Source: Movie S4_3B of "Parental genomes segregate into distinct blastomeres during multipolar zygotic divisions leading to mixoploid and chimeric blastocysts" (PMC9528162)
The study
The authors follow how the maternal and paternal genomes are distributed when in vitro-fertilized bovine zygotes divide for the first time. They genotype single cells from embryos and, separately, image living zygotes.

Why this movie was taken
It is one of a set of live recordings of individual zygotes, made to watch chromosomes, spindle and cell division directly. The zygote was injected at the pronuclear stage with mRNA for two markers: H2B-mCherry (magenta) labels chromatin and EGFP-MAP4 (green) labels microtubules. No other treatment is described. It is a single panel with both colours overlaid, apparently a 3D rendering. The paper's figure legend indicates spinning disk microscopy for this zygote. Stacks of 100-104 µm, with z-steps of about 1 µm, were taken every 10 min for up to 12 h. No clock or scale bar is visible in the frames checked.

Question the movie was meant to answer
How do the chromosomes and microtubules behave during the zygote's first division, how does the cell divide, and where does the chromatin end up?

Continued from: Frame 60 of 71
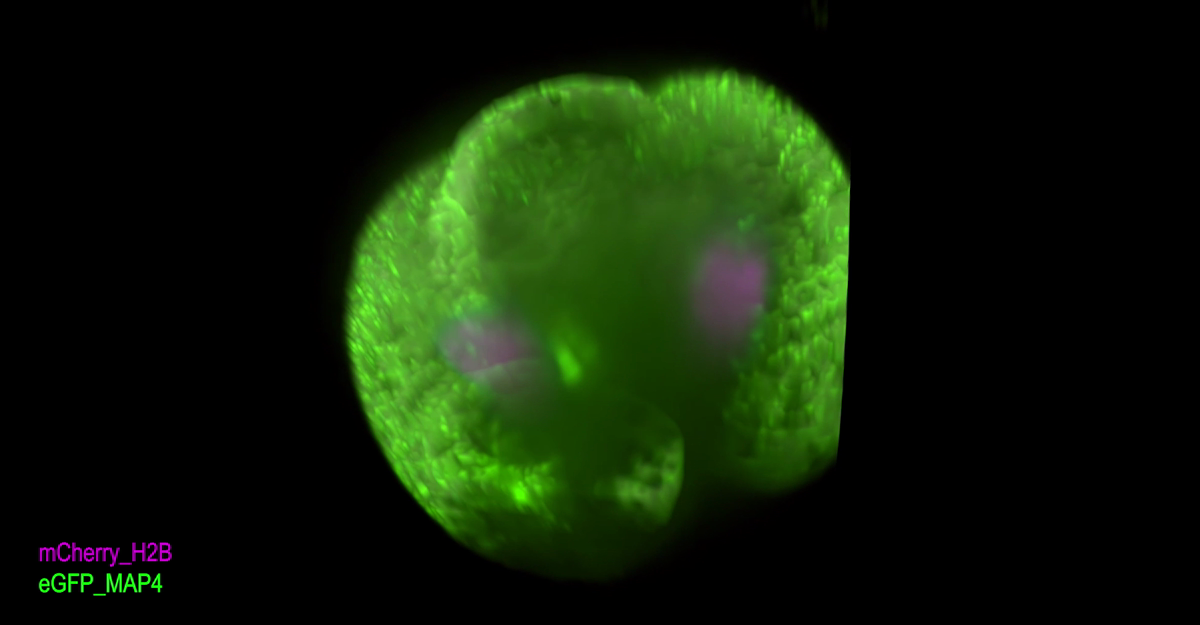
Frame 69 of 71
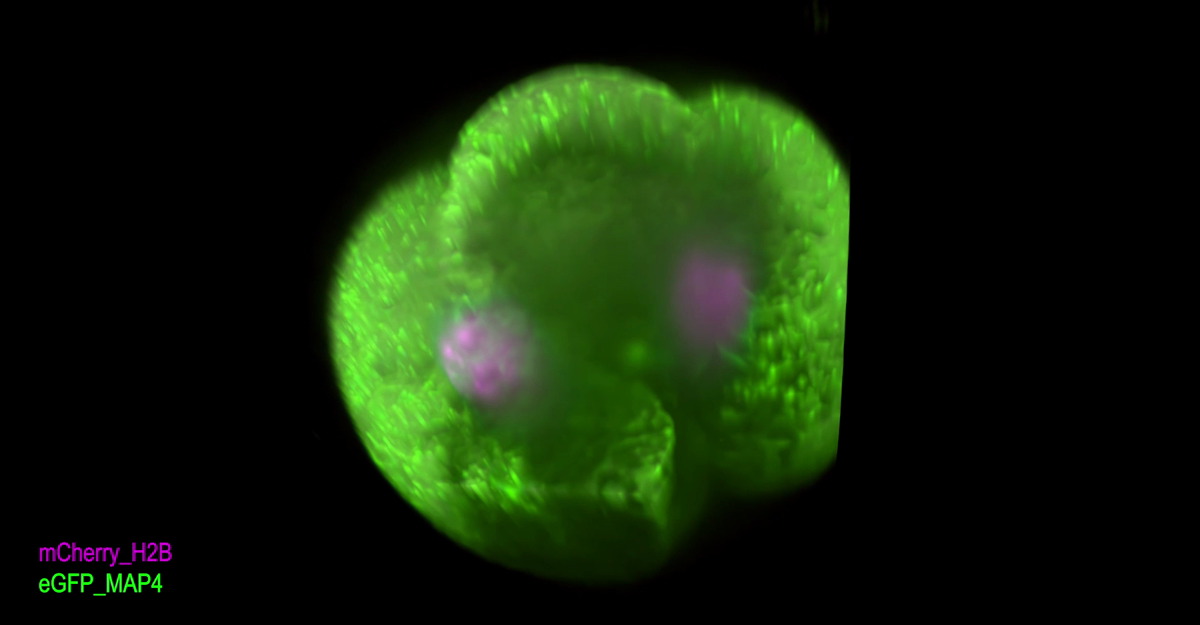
The daughter cells are settling into interphase, with their nuclei rebuilding and the division microtubules coming apart. The nucleus nearer the aster rounds up and, from about frame 65, shows several distinct H2B-rich patches, probably chromatin reorganising into denser domains, perhaps around nucleolar precursor bodies. Some of this detail may appear because the nucleus is nearer the surface. The other nucleus stays smooth and may simply lie deeper.

Central MAP4 collapses between frames 61 and 63 to a small spot that drifts away from the patchy nucleus toward the other one. This fits a midbody remnant after its microtubules disassemble, carried toward one daughter, though abscission is still not shown. The aster also disperses, while short MAP4 fibres persist in the outer cytoplasm.

The third lobe bulges again and both outer notches persist, so the flattening I described was temporary, not regression. The edge crossing the nucleus fades, but a faint contour still runs from that nucleus to the main cleft, as the boundary of the aster-bearing lobe would; the nucleus sits at its inner end, most likely within that lobe. The third lobe still has no visible H2B; whether it has sealed off as an anucleate cell remains unclear.

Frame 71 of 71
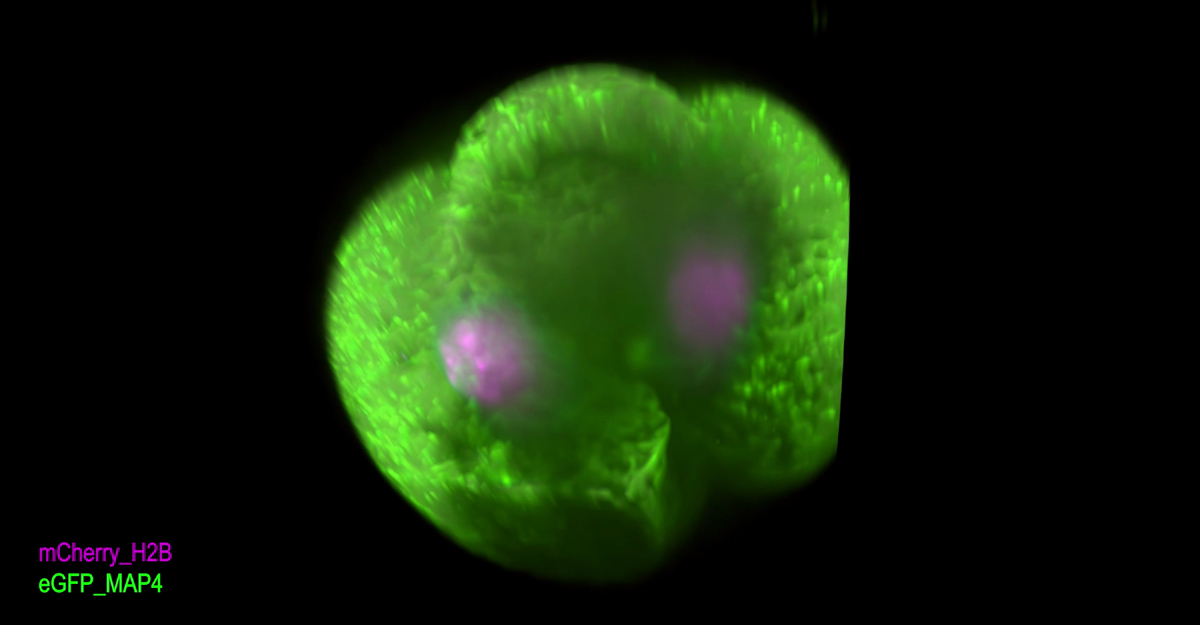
The embryo changes little in its last two steps, which suggests that its daughter nuclei and lobes have reached a fairly stable interphase state. The nucleus in the aster-bearing lobe keeps its H2B-rich patches. They shift slightly and two now lie closer together, which is within ordinary chromatin movement or small nuclear rotation. The other nucleus stays smooth. The midbody-like MAP4 spot persists between the two nuclei, a little fainter, while short cortical fibres remain and no spindle or aster re-forms.

The main cleft and both outer notches hold, so the three-lobed form has lasted more than 20 frames since furrowing began. The movie therefore ends with one bipolar division, two visible nuclei and a third lobe without detectable H2B. That lobe could be an anucleate cell or still share cytoplasm with a neighbour; a membrane marker would be needed to decide.

The stated 10-minute step would put about 6.5 h between the first condensed chromosomes and the first furrow. Bovine zygotes filmed every 2.5 minutes are in metaphase about 1 h after envelope breakdown, and one with multiple furrows showed them at 140 min (PMC8563290); human zygotes furrow after about 150 min (PMC11199590). A step nearer 2.5 minutes, or about 3 h in all, fits these better, so the slow anaphase I questioned is probably a timing problem.

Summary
The bovine zygote divides by gathering its chromosomes on a microtubule spindle, separating chromatids, then cleaving its cortex. I give frames because the interval is uncertain: the stated 10 minutes makes mitosis far longer than published, whereas 2.5 minutes, used for the same kind of stack in bovine zygotes (PMC8563290), fits. Condensed chromosomes emerge from the diffuse H2B patch by frame 6 and stay clustered, probably while kinetochore attachments are corrected. They form one tight plate by frame 27, and anaphase begins at frames 30–31, about 25 frames after condensation (4 h, or 1 h). Two similar chromatid sets move apart; a central spindle, resolved as MAP4 bundles in frames 39–42, probably helps push them. Both sets decondense from frame 39. Furrowing starts at frame 46, and within two frames a deep cleft and two opposite notches outline three lobes. The furrows converge on the MAP4 midzone, which compacts by frame 54 into a midbody-like spot. The lobes briefly flatten, then bulge again. By frame 71 two rounded interphase nuclei occupy the two larger lobes, and the third lobe shows no H2B.

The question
The movie answers partly. Chromosome behaviour is clear: one metaphase plate (frame 28) splits into two sets (31–37), with only a brief projection and fleck (34–36) and no lasting laggard or bridge, and the visible chromatin ends in two nuclei (71). The central spindle (42) and single split favour bipolar division, but its poles and early assembly are never resolved. The cortex furrows at three places (48, 54), leaving three lobes, one apparently without chromatin. The authors' caption places this movie among zygotes that cleave directly into three or four cells. From these frames alone, whether the third lobe is a separate anucleate cell or shares cytoplasm with a neighbour is undecided. Weak deep chromatin, or any beyond the cropped embryo edge, could be missed. H2B cannot distinguish the parental genomes.

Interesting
1. The cortex attempts three-way cleavage although the chromosomes divide only two ways (46–71). Short MAP4 fibres gather in the future third lobe (42–43) before its notches form, so microtubules away from chromatin may direct the extra furrows, producing a cell without a nucleus. I am confident of three lobes, unsure of three cells or of that cause. A membrane marker, a RhoA sensor and photoactivated cytoplasmic dye would test furrow signalling and closure.

2. A MAP4 focus near the cortex, away from chromatin, grows, loses and regains rays, then disperses (45–69). In the study's two-cell zygote the corresponding focus sits against its nucleus. It could therefore be a spindle-pole centrosome that came loose, as can happen in bovine zygotes (PMC8563290), or an extra aster. I am moderately sure it is an aster, unsure of its origin. Centrin and pericentrin labelling, then laser ablation before furrowing, would test this.

3. Chromatin decondenses about seven frames before any visible furrow, which itself comes about 15 frames after anaphase begins. The two-cell zygote shows the same order, so decondensing first is probably usual and does not explain the third lobe. Midzone signals may simply reach the cortex slowly in so large a cell. The order is fairly certain, the cause unknown. A Cdk1 activity sensor with RhoA imaging in many zygotes would help.

